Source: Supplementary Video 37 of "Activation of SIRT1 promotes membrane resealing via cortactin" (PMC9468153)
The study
The authors injure the plasma membrane of cultured cells (C2C12 mouse muscle cells, COS7 cells) and isolated mouse muscle fibres with a laser, and test whether the deacetylase SIRT1, its activator resveratrol and the actin-binding protein cortactin affect the response.

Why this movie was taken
The text does not cite this video and its caption gives only the number. From the single green channel and the filamentous pattern, it is most likely a C2C12 myoblast expressing actin-GFP (green, reports actin), filmed close up at one cell edge; the black area is outside the cell. Cell type and any drug or siRNA treatment are unsure. In the paper's general protocol, a 1 µm × 1 µm spot at the cell edge is hit with a 405 nm laser, 15 pulses over about 20 s. Confocal images are taken every 5 s for 20 s before injury, during or just after it, and every 5 s for 4 min afterwards. There is one panel; no clock, scale bar or injury mark is visible in the frames seen.

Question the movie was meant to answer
Does the actin distribution or the shape of the cell edge change after laser injury, and if so when and where?

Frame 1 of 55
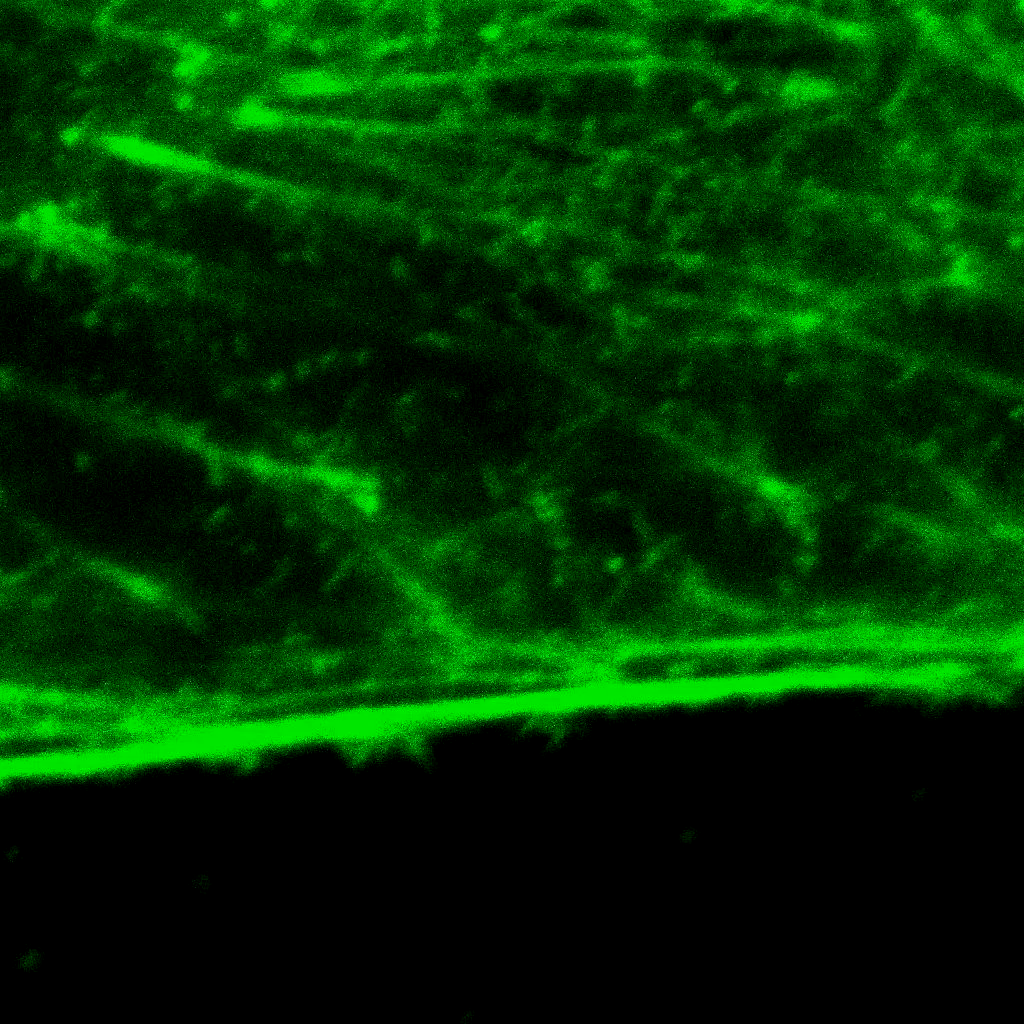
The cell, probably a C2C12 myoblast expressing actin-GFP, is holding its edge under tension with a thick peripheral actin cable, and its membrane appears intact. The cable runs unbroken along a smooth margin with no broad lamellipodium, which suggests a contractile border rather than an advancing one; myosin II usually supplies that tension, though it is not labelled here. Only a few short actin-containing spikes project outward, either small filopodia or retraction fibres. Behind the cable, thinner parallel bundles join the edge, and oblique stress fibres cross the cell body. Several thicken into bright ends, probably where they anchor at focal adhesions; farther in, some meet at a bright star-shaped node, and the puncta between them may be small actin patches or fibres seen end-on.

The laser will test how this network copes with a hole in the membrane. In other cells, calcium entering through a wound first depolymerises cortical actin, which then reassembles at the wound (PMC8509258). Cortactin supports Arp2/3-branched actin; SIRT1 can deacetylate cortactin, and mutants mimicking the deacetylated state bind filaments better (PMC13278358).

No gap, bleb or local actin build-up marks a wound, so this looks like the pre-injury baseline. The cable's signal already sits at the display ceiling along nearly its whole length, so further actin gain there would be missed.

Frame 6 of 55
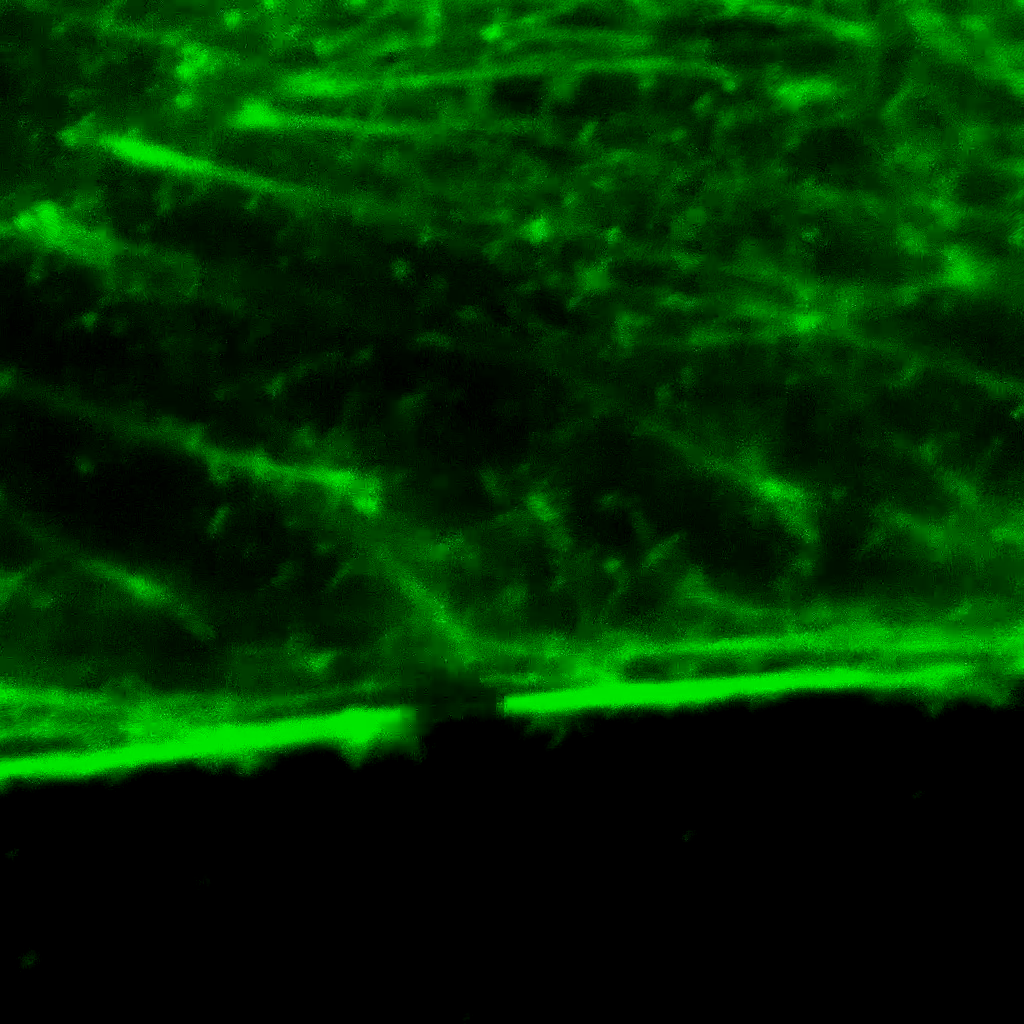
The laser has now struck the cell edge, and the peripheral actin cable has lost its signal over a short segment. The network held steady through the baseline, then the gap appeared abruptly by this frame, in line with the planned injury after about 20 s. The thinner bundles just behind the cable have also dimmed there.

Local heating or photodamage may have severed filaments, and calcium entering through a wound could help disassemble them, but bleaching of the GFP would look much the same; one end of the gap is cut off almost squarely, which favours a large bleaching share. The cable stumps have not visibly sprung apart: the thickening and spikes beside the gap stay in place. Either filaments still bridge the dark segment, or side attachments and adhesions hold the cut ends, so my earlier inference of high tension gains no support.

No actin has gathered at the site yet, and stress fibres farther inside are largely unchanged. With no membrane marker, a breach is likely but unproven.

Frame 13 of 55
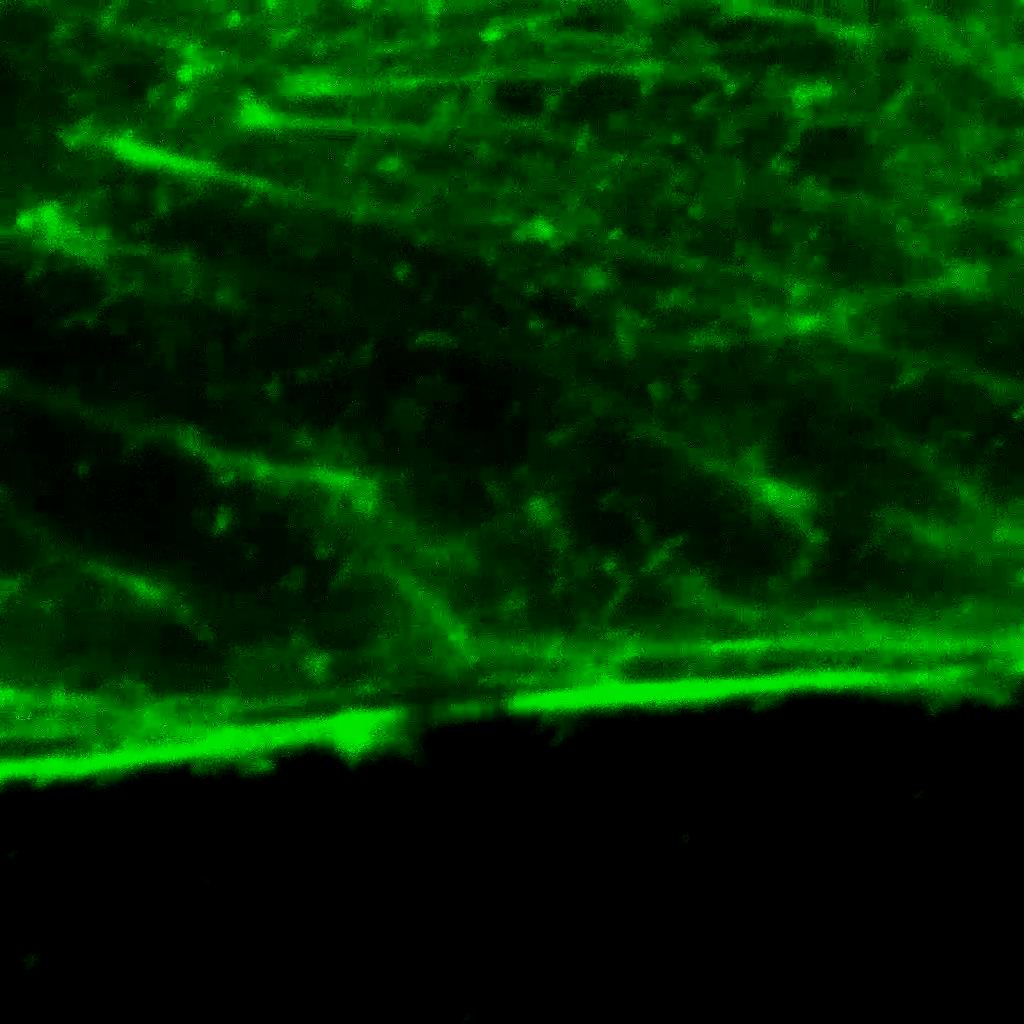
The cell is beginning to restore labelled actin across the injured edge, but only weakly and without a repair patch. Over seven frames, about 35 s if the planned interval holds, a faint strand has emerged in the dark segment, in line with the cable stump on one side. It is discernible by about frame 9 and a little clearer now, while that stump's square end has softened into a taper.

Fluorescent actin is probably exchanging into surviving bleached filaments, or new filaments are growing along the cable's old track. The alignment fits a partly preserved cable, but recovery of signal cannot separate these from slight sliding of labelled filaments.

The stumps remain almost in place and the margin neither blebs nor retracts, so the edge is still mechanically supported. The oblique fibre reaching the site also persists. Any membrane resealing by now has not required a visible actin build-up, though resealing itself is not reported here.

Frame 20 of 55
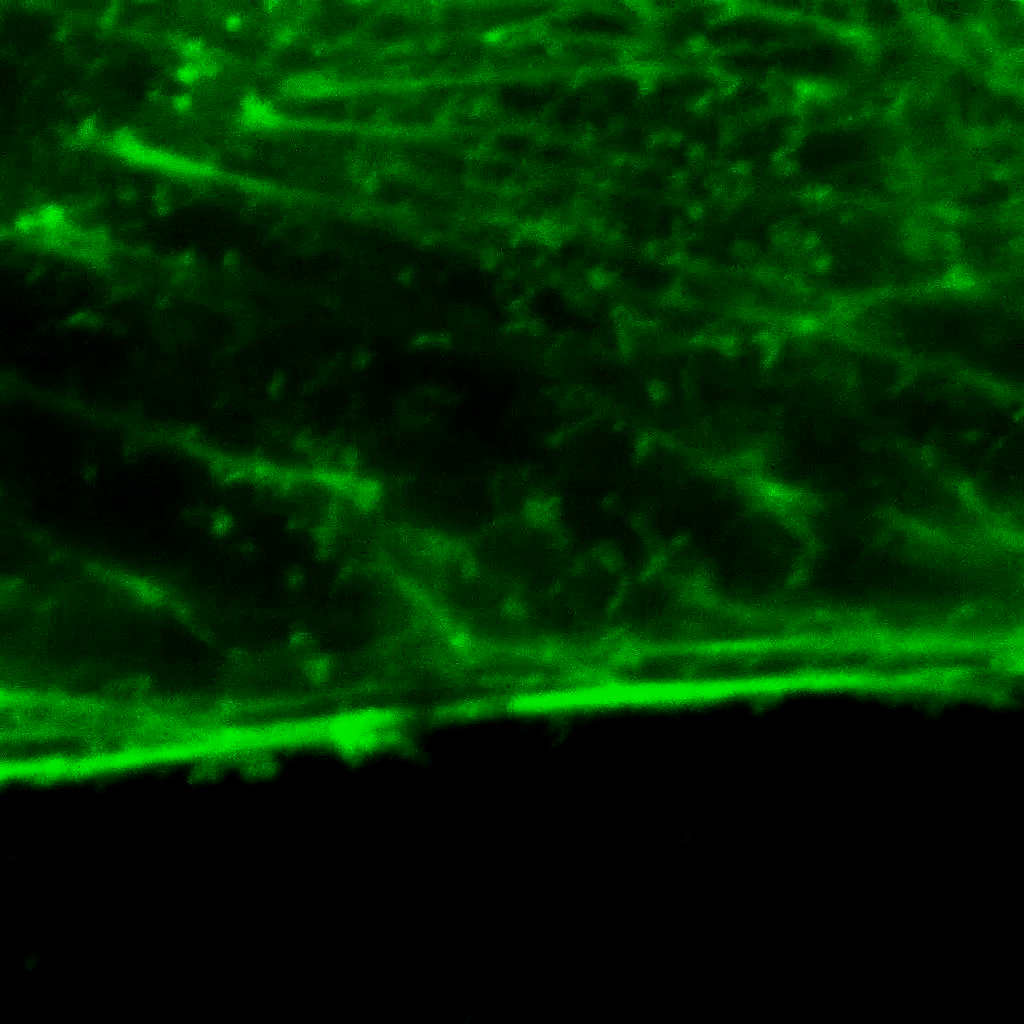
The cell keeps refilling the injured cable with labelled actin, still along the old track and without a repair patch. Over about 35 s of planned imaging time, the faint strand has brightened by about a third and joins the stump it lines up with more continuously, while a narrow dark break persists beside the thicker stump. A thin bundle just behind the edge has also become clearer. This steady, uneven recovery suits exchange or regrowth on a remaining scaffold, though bleached filaments and lost filaments still cannot be told apart.

Along the margin beyond the thicker stump, small actin-containing bumps have enlarged since the last note. They are probably local protrusions, perhaps Arp2/3-driven, but a link to the wound is unproven.

Deeper in the cell, clusters of puncta and small ring-like structures become distinct, while some stress-fibre ends have dimmed. Puncta are no more numerous overall than before the injury, so this looks like rearrangement rather than a general rise in actin patches. Actin-coated vesicles or local turnover could explain it; focus drift and the coarse image detail just after the injury limit that reading.

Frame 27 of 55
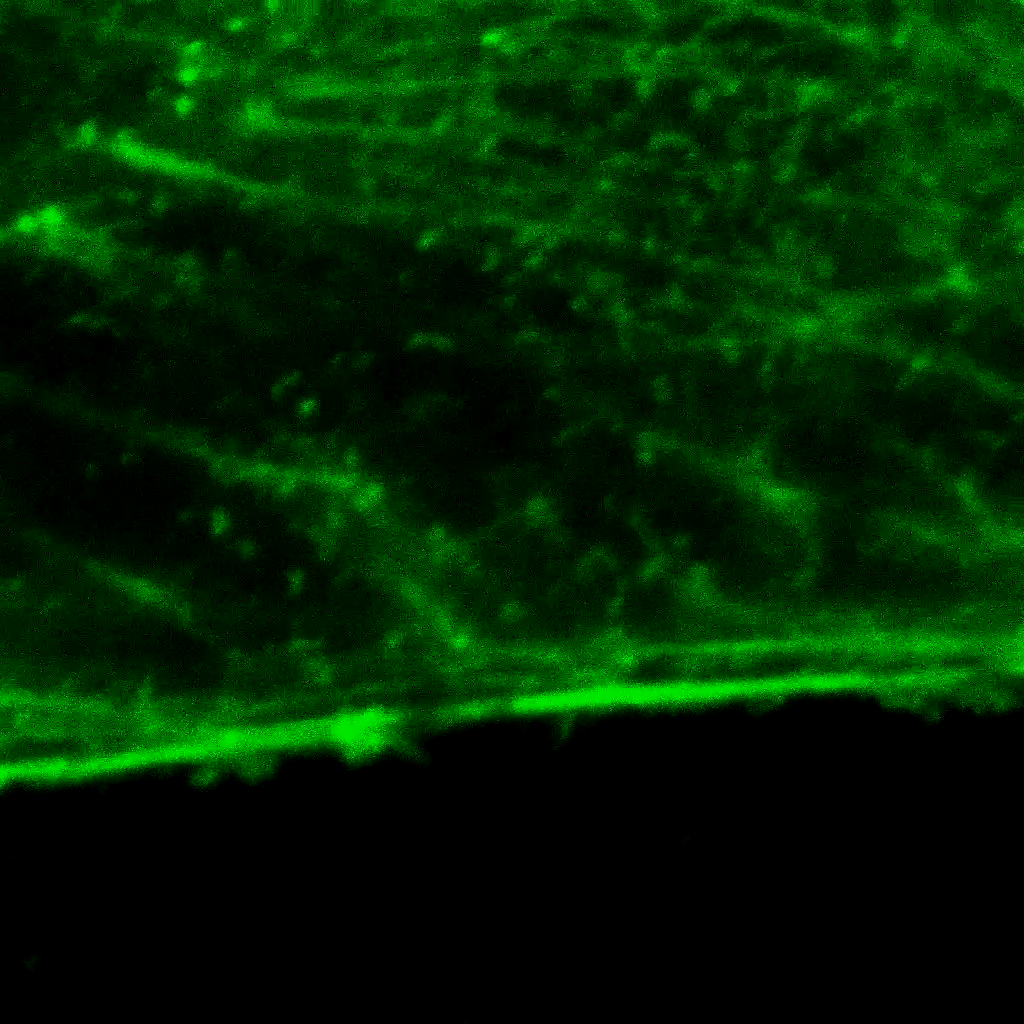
Refilling of the injured cable has slowed, while the cell reorganises actin elsewhere. The strand on the old track gains less than a tenth, and the break beside the thicker stump barely fills; because the cable beyond that stump loses about a tenth over the same frames, probably partly by imaging bleaching, exchange is continuing faster than the raw signal suggests. Actin in stress fibres is reported to turn over with a time constant of about 5 min (PMC9639824), so incomplete recovery by now does not by itself argue that filaments were lost.

At the wound side of the thicker stump, a bulge of actin keeps its signal while the cable beyond it dims, so it now stands out as a knot. It could be contracted cable, an adhesion or local assembly; saturation of the earlier signal hides whether it gained actin.

Deeper in the cell, several stress fibres fade gradually along their length, and discrete actin puncta shift or appear between them. The cell may be dismantling bundles and redistributing actin to patches or vesicles, though bleaching and focus drift could account for part of the dimming.

Along the intact margin beyond the thinner stump, small protrusions have spread outward, so the edge can still assemble actin away from the wound. The stumps stay anchored, and no patch fills the gap.

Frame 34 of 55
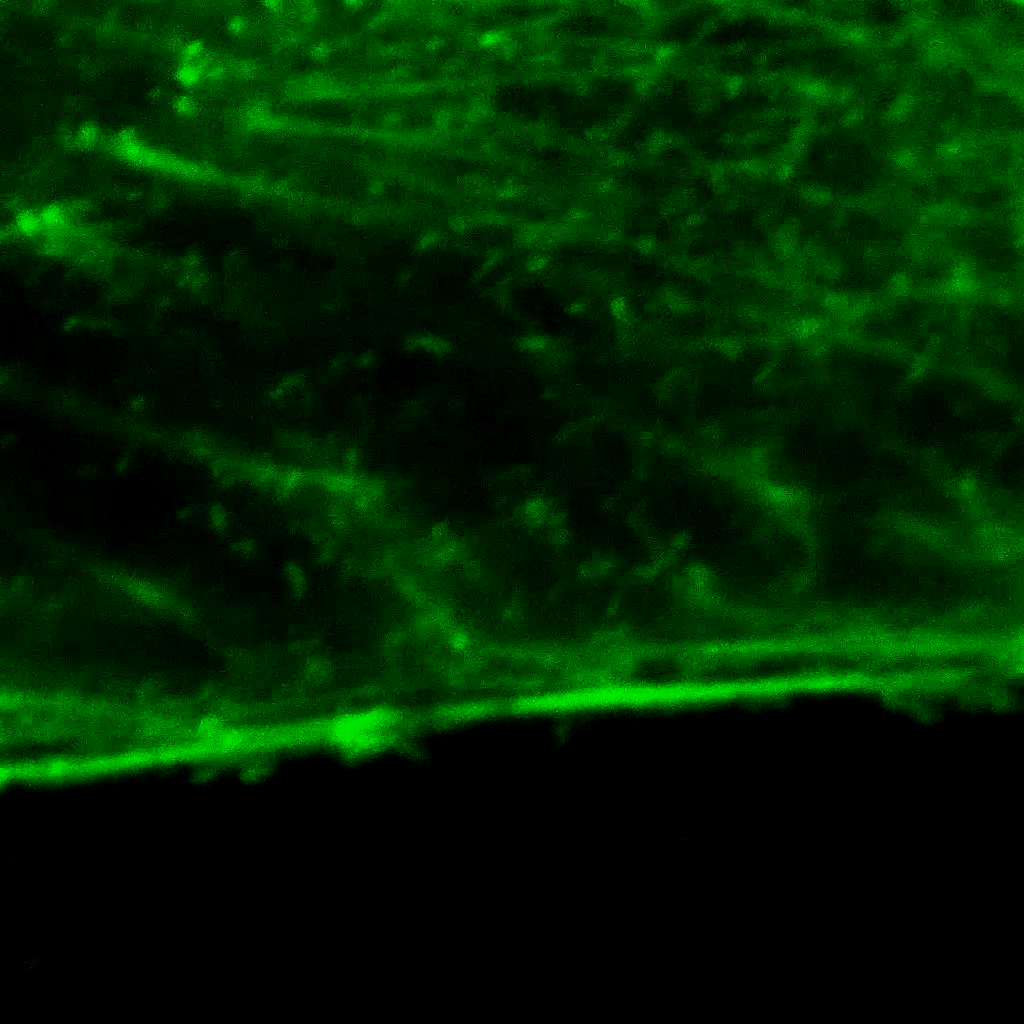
The cell is still slowly closing the break in its actin cable, now mainly at the end facing the thicker stump. Over about 35 s of planned time, the middle of the strand holds its level while that end brightens by about a fifth, leaving only a short dim interruption. The cable beyond the thicker stump loses about another tenth over the same frames, so the strand keeps gaining relative to it. This weakens the case for permanent filament loss: slow exchange into surviving filaments or gradual regrowth along them both fit. The tip of the thinner stump dims more than the cable beyond it, so a second, shallow dip now marks that junction; filaments there may be turning over into the bleached stretch. The spikes near the gap change little, and no patch fills the gap, nor does the edge bleb or retract.

Deeper in the cell, the branched stress-fibre bundles keep losing definition, while short actin rods become distinct between them; one emerges across a fading fibre and persists. The rods may be small dorsal microspikes or actin on moving vesicles, perhaps assembled from subunits released by the bundles. That transfer is a guess, since a small focus shift could both blur basal fibres and sharpen structures at another level. Without an uninjured control, a wound-triggered response cannot be told from ordinary turnover.

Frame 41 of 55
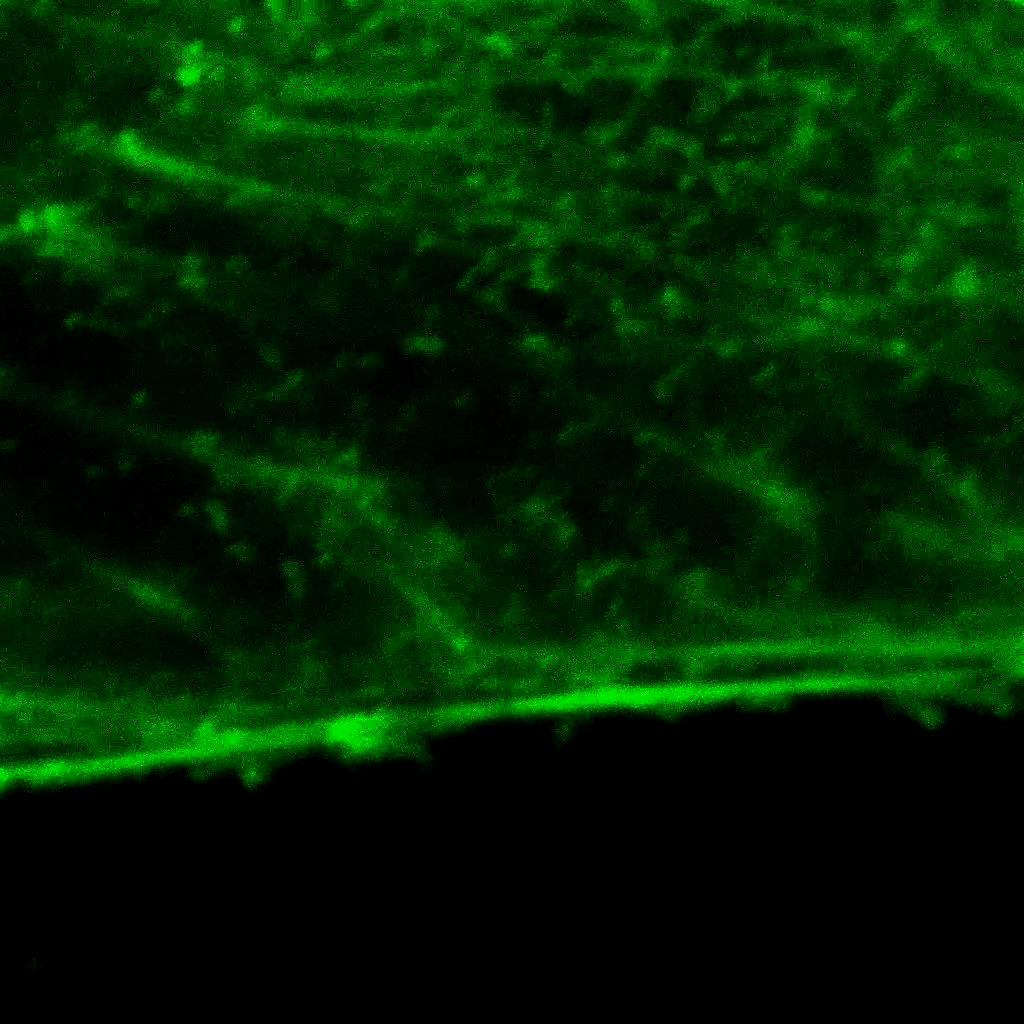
The cell now changes more in its internal actin network and along its free margin than in the injured cable, where refilling shows only a slight further gain. The strand keeps the old track and remains dimmer than the stumps; because the intact cable also dims slightly, imaging bleaching could hide slow exchange. The stumps stay anchored and no patch fills the gap.

Deeper in the cell, toward the intact side, short curved actin segments and dark hollows become more distinct over the interval. A new punctum appears about midway and persists, while a nearby rod fades and another shortens. These separate changes favour local assembly and disassembly over focus drift alone. The curved segments may be cortical actin or actin around vesicles, but no membrane marker identifies the hollows.

Along both intact stretches of margin, one small protrusion sharpens and pushes its tip farther out while the edge around it does not draw back, which fits local actin assembly better than withdrawal. The protrusions are not concentrated at the wound, so they may be ordinary edge turnover.

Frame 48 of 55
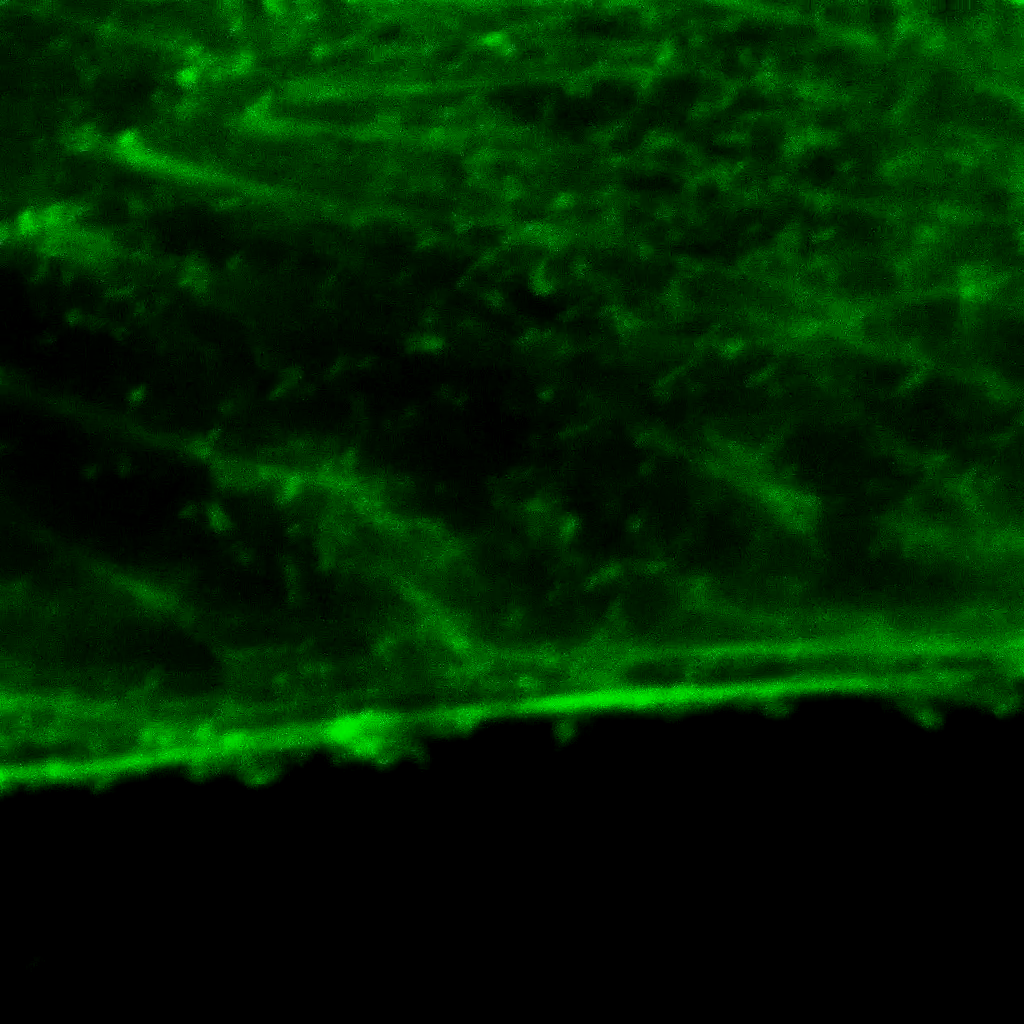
The cell keeps remodelling its margin, while the injured cable refills only slightly. A small actin thickening now lies along the outer side of the recovered strand, in what had been the dark segment. It is far too modest to call a repair patch, but suggests this stretch can again support local assembly. The middle of the strand is now about as bright as the cable beyond the thicker stump, chiefly because that cable has kept dimming; the thinner-stump side remains brighter. Both junctions with the stumps stay dim.

Deeper in the cell, toward the intact side, the star-shaped actin node that has stood there since before the injury still holds its place. Its straight arms, one reaching a bright spot and another ending in a hooked tip, look crisper from about frame 45, yet the node does not brighten and is much fainter than at the start. A persistent fibre junction returning to focus, or losing the haze around it, fits better than newly gathered filaments. Two nearby puncta fade over the same frames.

Beyond the thicker stump, a pointed protrusion broadens and rounds, reversing the sharpening I described earlier. That fits ordinary edge turnover.

